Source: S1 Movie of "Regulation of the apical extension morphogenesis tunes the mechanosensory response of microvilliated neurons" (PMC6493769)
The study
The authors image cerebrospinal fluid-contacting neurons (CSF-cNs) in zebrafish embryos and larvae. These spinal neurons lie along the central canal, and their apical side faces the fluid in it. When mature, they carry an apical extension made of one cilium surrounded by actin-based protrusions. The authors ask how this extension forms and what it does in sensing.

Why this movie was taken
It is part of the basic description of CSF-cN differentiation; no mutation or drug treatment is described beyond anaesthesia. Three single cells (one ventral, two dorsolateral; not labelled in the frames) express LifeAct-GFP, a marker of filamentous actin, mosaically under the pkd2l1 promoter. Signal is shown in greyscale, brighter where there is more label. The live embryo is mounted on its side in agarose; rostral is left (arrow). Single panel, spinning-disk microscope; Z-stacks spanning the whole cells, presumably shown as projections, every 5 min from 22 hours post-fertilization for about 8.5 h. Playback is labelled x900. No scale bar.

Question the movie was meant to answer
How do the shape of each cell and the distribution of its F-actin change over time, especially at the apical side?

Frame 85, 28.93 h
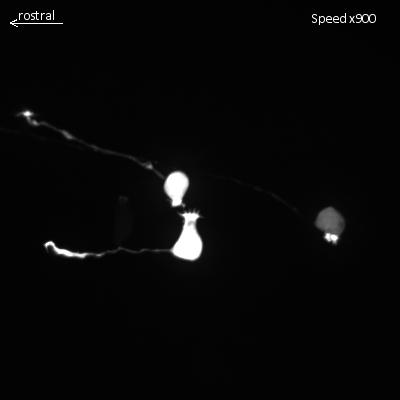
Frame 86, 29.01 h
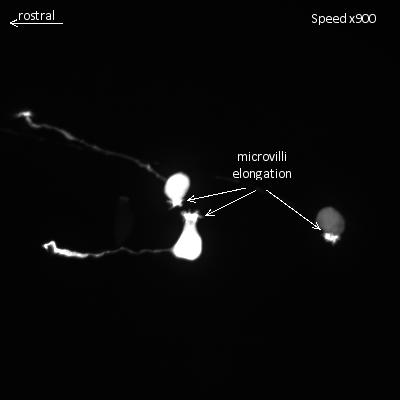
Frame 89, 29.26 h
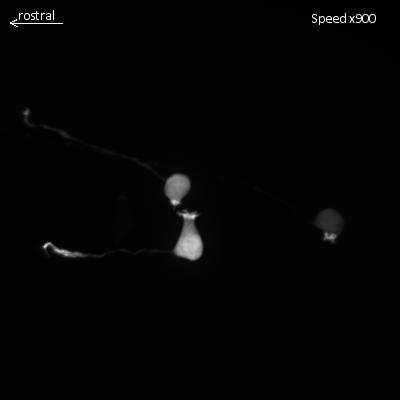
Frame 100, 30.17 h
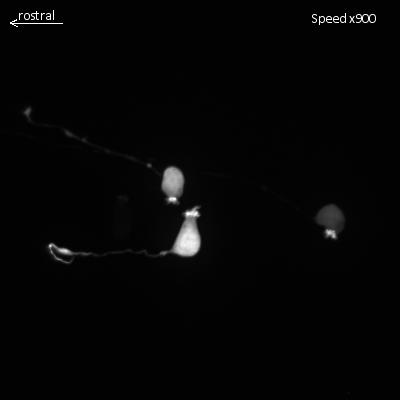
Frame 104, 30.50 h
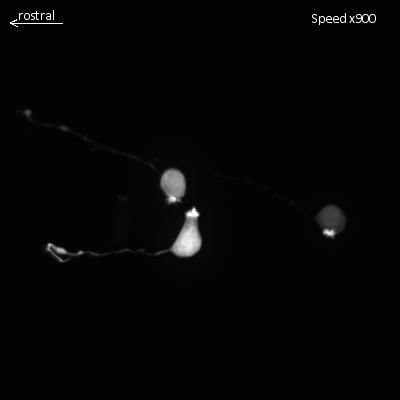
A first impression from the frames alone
Actin-rich link almost spans the canal between two CSF-cNs. Seen: the dorsolateral apex stretches caudally from 29.59 h. A jagged F-actin strand nearly reaches the ventral cell's rostral corner at 29.76 h, persists at 29.84 h and is gone by 29.92 h. Inference: protrusions from opposite canal walls may touch briefly, which could allow apical contact between differentiating neurons or mean that the lumen is still narrow. Overlap at different depths could look identical.

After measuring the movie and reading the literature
Fleeting actin thread joins two canal neurons
Once in the film, for two successive snapshots, a thin actin-filled thread seems to join the fluid-facing tips of two young zebrafish spinal sensory neurons; the flattened film cannot show whether they touch or merely overlap in depth.

The test that would decide this, whether the strand and both caps share a z-plane, cannot be run: only a projection exists. What follows is one event, in one cell pair of one embryo, in 2 of 96 distinct frames.

Young CSF-contacting neurons grow an actin brush into the central canal. Here a dorsolateral and a ventral cell lie with their actin caps about 24 pixels apart, and the first reader saw a jagged strand almost joining them near 29.8 h.

The strand is there. The brightest continuous path between the cells reaches 0.38 and 0.31 of the dorsolateral soma's brightness in frames 95 and 96, against at most 0.13 (median 0.05) elsewhere. It is faint on its dorsolateral side and breaks at the half-soma threshold. Cap spacing is unchanged and was smaller in unlinked frames 89-91, so blur is unlikely, though from frame 91 a 3-pixel approach would almost imitate it. The frames are not repeats. Enlarged views show the dorsolateral cap leaning, filaments leaving the ventral corner, a beaded strand, then stubs.

The simplest reading is protrusions from both caps lining up. One result weakens it: long protrusions are rare. The ventral cap reaches beyond 6 pixels in 1 of 90 unlinked frames; the dorsolateral cap peaks at 5 pixels, in the frame before the link. Yet in frame 81 both caps reached out and did not link. The dorsolateral soma bulges and its apex dips in the same window, but the bulge peaks after the link has gone. Cause is therefore untested, as are touch, adhesion and signalling. I put touch at about 0.35, since the dorsolateral cap belongs to the lateral wall and the ventral one to the midline. The lumen idea is untested; the canal is about 8.9 um wide at 30 hpf and the strand about 2 um by an indirect scale.

In the source paper, Fig 1 is drawn from these time-lapses and shows this kind of pair with an empty gap. No passage returned mentions contact between cells. In 72-hpf examples the two subtypes' brushes abut in Fig 3A but are separate in Fig 6A, so later proximity is unsurprising. The nearest paper opened, on chick neural tube, describes long luminal actin protrusions over neighbouring cells, with no opposite-side contact returned. What remains new is a possible link between two CSF-cN subtypes, seen once. The other movie cannot test it. The original Z-stacks would.

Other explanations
(1) Overlap in projection at different depths, no touch: about 0.55. For: lateral versus midline geometry (Figs 3A, 6A). Against: coordinated extension from both corners, two frames. Not testable here.
(2) Blur or compression joining bright caps: about 0.04. Against: unchanged cap spacing, closer unlinked frames. For: frame 91 would need only about 3 px of approach.
(3) Repeated, spliced or rescaled frames: about 0.01. Display range drops at frame 89, before the event; 95 and 96 differ.
(4) Tissue deformation bringing protrusions into line: about 0.5 as a contributing cause, compatible with (1) and with touch. For: DL bulge and apex dip in the same window. Against: the bulge is largest at frame 98, after the link is gone. Neighbours unlabelled, so untested.
(5) Remnant of earlier midline adhesion: about 0.03. The cells were mostly 9-18 px apart, unlinked, for hours before.
(6) Cilium or Reissner fibre: about 0.02. LifeAct labels F-actin (established knowledge) and the strand runs into both actin caps.

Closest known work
PMC8995095 (opened in passages): live chick neural tube; actin-rich microvilli, lamellipodia and long thin protrusions (5.34 +/- 1.89 um) into the lumen and across neighbouring endfeet. Same: dynamic luminal actin protrusions, long enough for this gap. Differs: chick neuroepithelial cells, reach over cells of the same surface; a search inside it for opposite-side contact returned none. Left as new: only a possible brief link between a ventral and a dorsolateral CSF-cN, n = 1.
PMC5994761 (opened in passages): opposing apical adhesions across the zebrafish neural midline that dissolve before the lumen opens; earlier, and not actin strands.
PMC5428266 (opened in passages): EM of ventral and dorsal CSF-cN microvilli and cilium; no cell-cell apical contact in passages read.
PMC6989091 (opened in passages): canal diameter at 30 hpf.
PMC10617989 (opened in passages): possible Reissner fibre contact with CSF-cNs.
Search abstracts only: PMC8329733, PMC9930133, hepatocyte bulkheads crossing a lumen, structural and junction-sealed; PMC7774892, release of contralateral adhesions.

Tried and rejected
Blur between caps and repeated or spliced frames: rejected as explanations. That the link recurs: rejected, 1 event; frames 85 and 90 reach only 0.13. That the link pulls the apices together: not supported. That long protrusions are common, which I first implied: corrected, they are rare. S2 as a control: impossible. Narrow-lumen inference: not testable from the strand.

